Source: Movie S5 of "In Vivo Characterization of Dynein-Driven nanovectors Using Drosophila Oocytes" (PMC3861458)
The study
The authors inject 100 nm fluorescent polystyrene beads (fluospheres, FS) into living Drosophila oocytes. The beads carry, through a PEG spacer, different short peptides based on the binding motif for LC8, a light chain of the motor dynein. Time-lapse imaging is used to compare how beads with different peptides behave in the cytoplasm.

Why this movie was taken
It is one of the peptide-variant tests. The beads carry Mut3(G+1), a peptide in which a threonine of the TQT core motif is replaced by glycine. The oocyte expresses nls-GFP (green), which marks nuclei; the beads are shown in red to yellow-white. Single panel; in the paper's figures dorsal is up and posterior is to the right, and this view probably follows that. 13 frames, 1 every 5 min; the printed clock (hh:mm) runs from 00:36 to 01:36, probably counted from injection, as the movies are said to start about 30 min after it. Scale bar 25 µm.

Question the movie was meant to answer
How are the beads carrying this peptide distributed in the oocyte, and does that distribution change over time?

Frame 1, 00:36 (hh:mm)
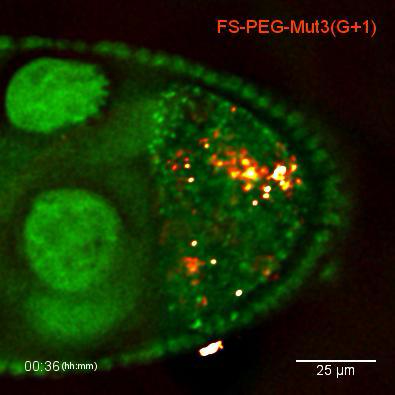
This is a Drosophila egg chamber, probably around stage 9. The nurse cells, with huge polyploid nuclei filled with nls-GFP, supply the oocyte at the posterior end, and a follicular epithelium encloses both. At the dorsal-anterior corner, where the oocyte nucleus normally sits at this stage, only a granule-rich, slightly brighter area shows, so the nucleus probably lies out of focus. The granules in the ooplasm and along its cortex may be yolk, which is autofluorescent in other work (PMC4580948).

In stage 9 oocytes microtubules grow mainly from the anterior and lateral cortex, with a slight bias of plus ends toward the posterior (PMC4580948). Dynein therefore brings cargo to minus ends that are densest anteriorly, although its individual runs can point in any direction (PMC5125753). Kinesin-1-driven flows of about 20 nm/s stir everything (PMC5688094). LC8 binds TQT-type peptides in a groove that dynein's intermediate chain also uses, so it is uncertain whether a peptide-coated bead can recruit the motor. Known LC8 ligands strongly prefer threonine at +1 (PMC3078936), so the glycine probably weakens binding.

At 36 min, the beads are already unevenly spread. The largest group lies in the dorsal-posterior ooplasm and nearly reaches its edge there, leaving the posterior pole itself clear; smaller clusters and bright spots lie anteriorly and ventrally. Most must be aggregates or unresolved groups of 100 nm beads. Essentially none are visible in the nurse cells, and the mass outside the ventral epithelium is probably spilled beads. One frame cannot separate transport from flow or from where the injection placed them.

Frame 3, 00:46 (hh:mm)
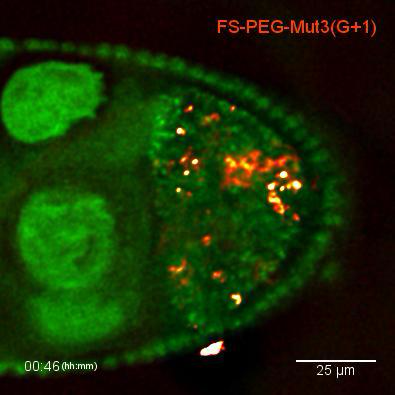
The ooplasm is slowly stirring the beads, and they are not collecting at either pole. The dorsal-posterior group persists but changes shape: its bright core loosens into a dimmer mesh, its anterior fringe thins, and its posterior end extends ventrally in a short curved string that comes near the posterior edge without spreading along it. Ventrally, what look like the same few spots shift only a few micrometres in ten minutes, not all in one direction. A bright spot that appeared dorsal-anteriorly by 41 min then seems to move about 5 µm anteriorly and ventrally.

These net displacements, up to about 16 nm/s, are no faster than the cytoplasmic flow measured at this stage (about 20 nm/s, PMC5688094), whereas dynein-driven RNA particles run at about 0.6–0.8 µm/s (PMC5125753). Slow flow is therefore the simpler reading, although brief or opposing motor runs could be missed at 5 min intervals. Some dorsal-anterior granules now look streaked, perhaps from movement during the scan. The nurse-cell nuclei also shift slightly while the spilled mass stays put, so some dimming or new spots may reflect beads crossing the focal plane.

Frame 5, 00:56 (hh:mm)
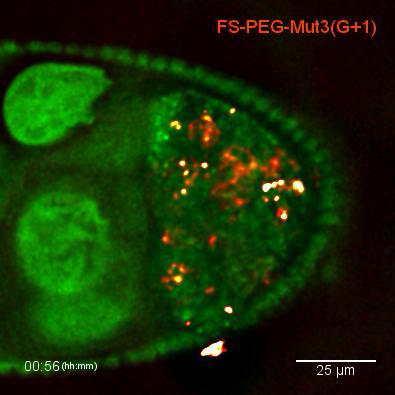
The ooplasm keeps stirring the beads without gathering them at either pole. The dorsal-posterior mass loosens further, spreading ventrally and slightly anteriorly into a dim mesh with open loops. Its posterior string resolves into bright spots; one large spot sits close to the dorsal-posterior edge of the ooplasm.

Probable tracks disagree in direction. The dorsal-anterior spot resolves into a small group that ends only 1–2 µm from its 46 min position, slightly dorsal of it, while one nearby spot moves about 3 µm posteriorly. The ventral spot appears to move about 5 µm toward the cortex by 51 min, then partly back. Opposing directions alone do not exclude dynein, whose cargo can run both ways (PMC5125753), but such slow, reversing displacements favour local flow.

Beads in the mesh and the anterior-ventral cluster now outline small loops, perhaps crowded between yolk granules or stuck to vesicles. A dorsal cluster sharpens by 56 min from a few faint spots at 51 min, probably carried into focus, since nurse-cell nuclear profiles also change. With it, the share of bead signal in the anterior quarter of the ooplasm rises modestly, to roughly a fifth, but the beads stay scattered and do not line the anterior cortex.

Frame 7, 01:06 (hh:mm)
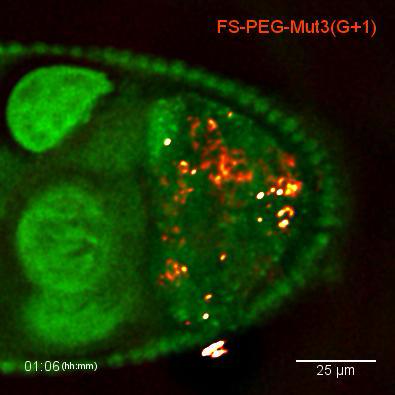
The ooplasm keeps churning, with more anterior movement in places but no clear sorting of the Mut3(G+1) beads. The dorsal-posterior mesh coils into a swirl by 01:01, then shifts roughly 2–3 µm anteriorly and merges with the loosening dorsal cluster, which had briefly formed a ring about 10 µm across. That ring holds no nls-GFP, so it does not outline a nucleus; beads around a yolk-rich or vesicle-filled region, or a small eddy, are possible. Anterior to it, a diffuse GFP patch is emerging among the granules of the dorsal-anterior corner, probably the oocyte nucleus coming into focus.

The ventral spot probably travels 7 µm anteriorly, most of it before 01:01, yet a mid-ventral one shifts about 5 µm posteriorly and ventrally in the later half. The dorsal-anterior spot moves about 5 µm ventrally and 3 µm anteriorly, ending beside the diffuse GFP patch. Such disagreement between regions still favours local flow, though short dynein runs cannot be excluded.

A loose scatter of dim beads lies near the anterior margin, too sparse to call accumulation. The posterior beads regroup into clumps and a hook, suggesting aggregates that deform and break. They remain close to the dorsal-posterior edge without spreading into a cap around the pole.

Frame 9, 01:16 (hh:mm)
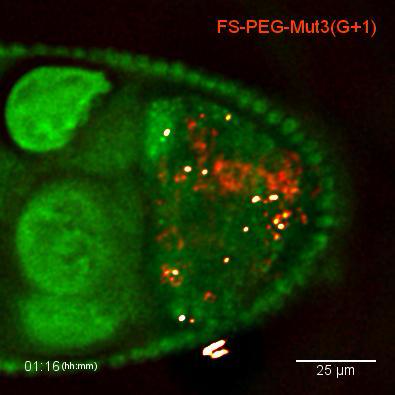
The ooplasm still carries Mut3(G+1) beads in conflicting directions without sorting them. Near the ventral cortex, a bright spot probably moves about 7 µm anteriorly by 01:11 and then stalls, while the spot just dorsal to it barely moves. A mid-posterior spot shifts about 5 µm anteriorly and ventrally, again mostly by 01:11, yet one in the dorsal-anterior ooplasm appears to drift 3 µm posteriorly afterwards. Fast and stalled phases could reflect variable flow, short motor runs or temporary trapping among yolk and vesicles.

The dorsal-anterior spot slides about 3 µm dorsally and then pauses beside the smoother GFP patch that is probably the oocyte nucleus. It is one aggregate; no wider layer of beads forms around the patch.

The dorsal mesh draws into a broad, dimmer band that rejoins the posterior group, undoing part of its earlier anterior shift. The posterior hook breaks into separate spots, supporting deformable aggregates, though focus may contribute to the dimming.

A few faint specks lie at or just beyond the posterior ooplasm edge, as one did around 00:51, too few to indicate posterior delivery. The anterior beads remain scattered in clusters and loops, with no growing anterior layer.

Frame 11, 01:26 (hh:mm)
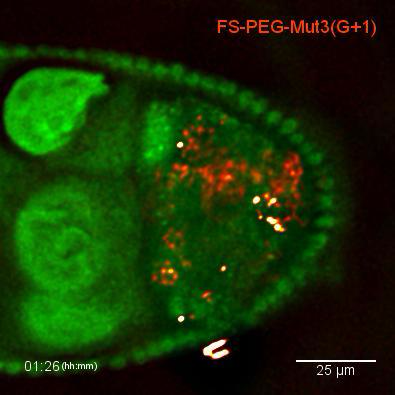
The ooplasm keeps moving beads in bursts without sorting them to a pole. The dorsal-anterior spot probably travels about 5–6 µm posteriorly and ventrally by 01:21, then stalls; in doing so it leaves the edge of the smooth GFP patch, now a fairly clear profile of the probable oocyte nucleus, so it was not held there. Over the same ten minutes the ventral cortical spot and one bright posterior spot stay almost in place, while the mid-ventral spot moves 2–3 µm ventrally, mostly after 01:21. Such local differences still suit patchy flow and trapping, though short motor runs remain possible.

The dorsal band forms another ring by 01:21, roughly 12 µm across, which opens into a mesh spreading anteriorly and ventrally, and the anterior-ventral cluster becomes a ring of about 7 µm. Repeated rings suggest that beads crowd around vesicle- or yolk-rich patches, or circle in small eddies. A bright anterior pair gives way to a dimmer cluster, and a mid-posterior spot fades away; focus change is likely, since nurse-cell nuclear profiles also alter.

The dorsal-posterior mesh draws into a clump about 15 µm long that lies against the ooplasm edge. It is rearranged material already present in that region rather than a cap at the pole. No anterior layer forms.

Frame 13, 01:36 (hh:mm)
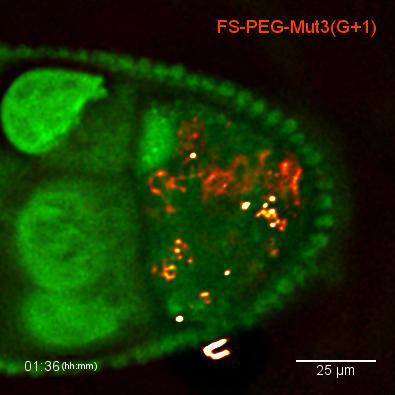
Over the last ten minutes the ooplasm still moves Mut3(G+1) beads in patches, and the hour ends without sorting them to a pole. The dorsal-anterior spot moves about 4 µm posteriorly and ventrally by 01:31, farther from the smooth GFP patch, then slows. One bright posterior spot does the opposite, barely moving before shifting about 3 µm anteriorly, while the ventral cortical spot stays put.

The dorsal beads round up into another ring, about 14 µm across, at 01:31, and it has collapsed into a mesh by 01:36. Such short-lived rings argue for beads moulded around yolk or vesicles, or for small eddies. Another ring, about 8 µm across, opens near the nurse-cell border just ventral to the patch. It raises the share of bead signal in the anterior quarter of the ooplasm to about 24%, from 9% at 00:36, but only about 3% lies within 4 µm of the border, so this is a local cluster and not an anterior layer. A dorsal-posterior clump still lines the ooplasm edge; the pole beside it stays nearly clear.

The patch at the dorsal-anterior corner is now smooth and at its brightest, most likely the oocyte nucleus in focus, and beads do not encircle it.

Weak LC8 binding could explain the lack of sorting. In the paper's other movies, DIC-peptide beads line the anterior cortex and gather at the nucleus, whereas bare PEG-OMe beads stay dispersed in the ooplasm as these do.

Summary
Nurse cells, marked by nls-GFP in their nuclei, supply this oocyte, probably around stage 9. In other work at this stage, kinesin-1 drives slow flows of about 20 nm/s (PMC5688094), while dynein moves cargo toward minus ends that are densest at the anterior, by runs that can point in any direction (PMC5125753).

At 00:36 the largest bead group lies in the dorsal-posterior ooplasm, nearly touching its edge, with smaller clusters anteriorly and ventrally. By 00:56 it has loosened into a mesh, and by 01:06 part has shifted anteriorly. Through 01:26 and 01:36 this material repeatedly spreads, forms rings and collapses, while its posterior part draws into a clump along the dorsal-posterior edge.

The ooplasm moves individual spots slowly and in conflicting directions. From 00:56 to 01:36 a posterior spot drifts about 7–8 µm anteriorly and ventrally, while a dorsal-anterior spot pauses beside the probable oocyte nucleus and then ends about 5 µm posterior and 9 µm ventral of its start. One ventral spot probably travels about 18 µm anteriorly by 01:11, then stays put. Net speeds reach about 20 nm/s at most, as expected for flow. Patchy flow with temporary trapping fits best, though 5 min sampling would miss brief motor runs. Focus also changes, so some gains and losses are not transport.

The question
Mut3(G+1) beads are distributed unevenly, as clusters and bright spots within the ooplasm, with essentially none visible in the nurse cells. The distribution is rearranged locally (00:56, 01:06, 01:26), but 00:36 and 01:36 share a dominant dorsal-posterior population and smaller anterior and ventral ones. The share of signal within 12 µm of the nurse-cell border rises from about 9% to 24%, through both focus change and movement, yet only about 3% ends within 4 µm of it. No anterior layer, perinuclear shell or posterior cap forms.

The movie answers the descriptive question fairly clearly for one plane of one oocyte. In the paper's other movies, DIC-peptide beads line the anterior cortex from the start (very roughly 40–70% of signal within 4 µm of the border) and gather at the nucleus, whereas bare PEG-OMe beads remain mostly dispersed (about 5–10%). These beads resemble the bare ones, which fits lost LC8 binding. One oocyte per movie, different injection sites and no binding measurement here leave that cause inferred.

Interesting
1. The probable ventral track (00:36 to 01:11) runs anteriorly near the cortex, then stalls in the anterior-ventral ooplasm to the end. It could reflect a local current or intermittent dynein runs; confidence is low to moderate because identity is inferred between frames. Imaging every second, with dynein inhibition and a passive flow tracer, would separate these.

2. Beads repeatedly arrange into rings (dorsally at 01:01, 01:21 and 01:31, and anteriorly at 01:26–01:36). Bare PEG-OMe beads in the paper's control movie also form a ring, so the LC8 peptide is not required. They may coat yolk or vesicles, or circle in eddies. Yolk and membrane markers with fast z-stacks would test this.

3. The ooplasmic granules lose about 40% of their contrast, mostly by 01:01, while nls-GFP in the nurse-cell nuclei does not dim. Similar granules fade in the other nls-GFP movies, so this is probably bleaching of autofluorescent yolk rather than an effect of this peptide. Meanwhile a dorsal-anterior patch brightens steadily from the first frames and looks smooth by 01:26–01:36; its position matches the oocyte nucleus in the DIC-peptide movie, so it is most likely that nucleus coming into focus. A lamin marker would confirm the nucleus; reduced-exposure controls would test the granules.

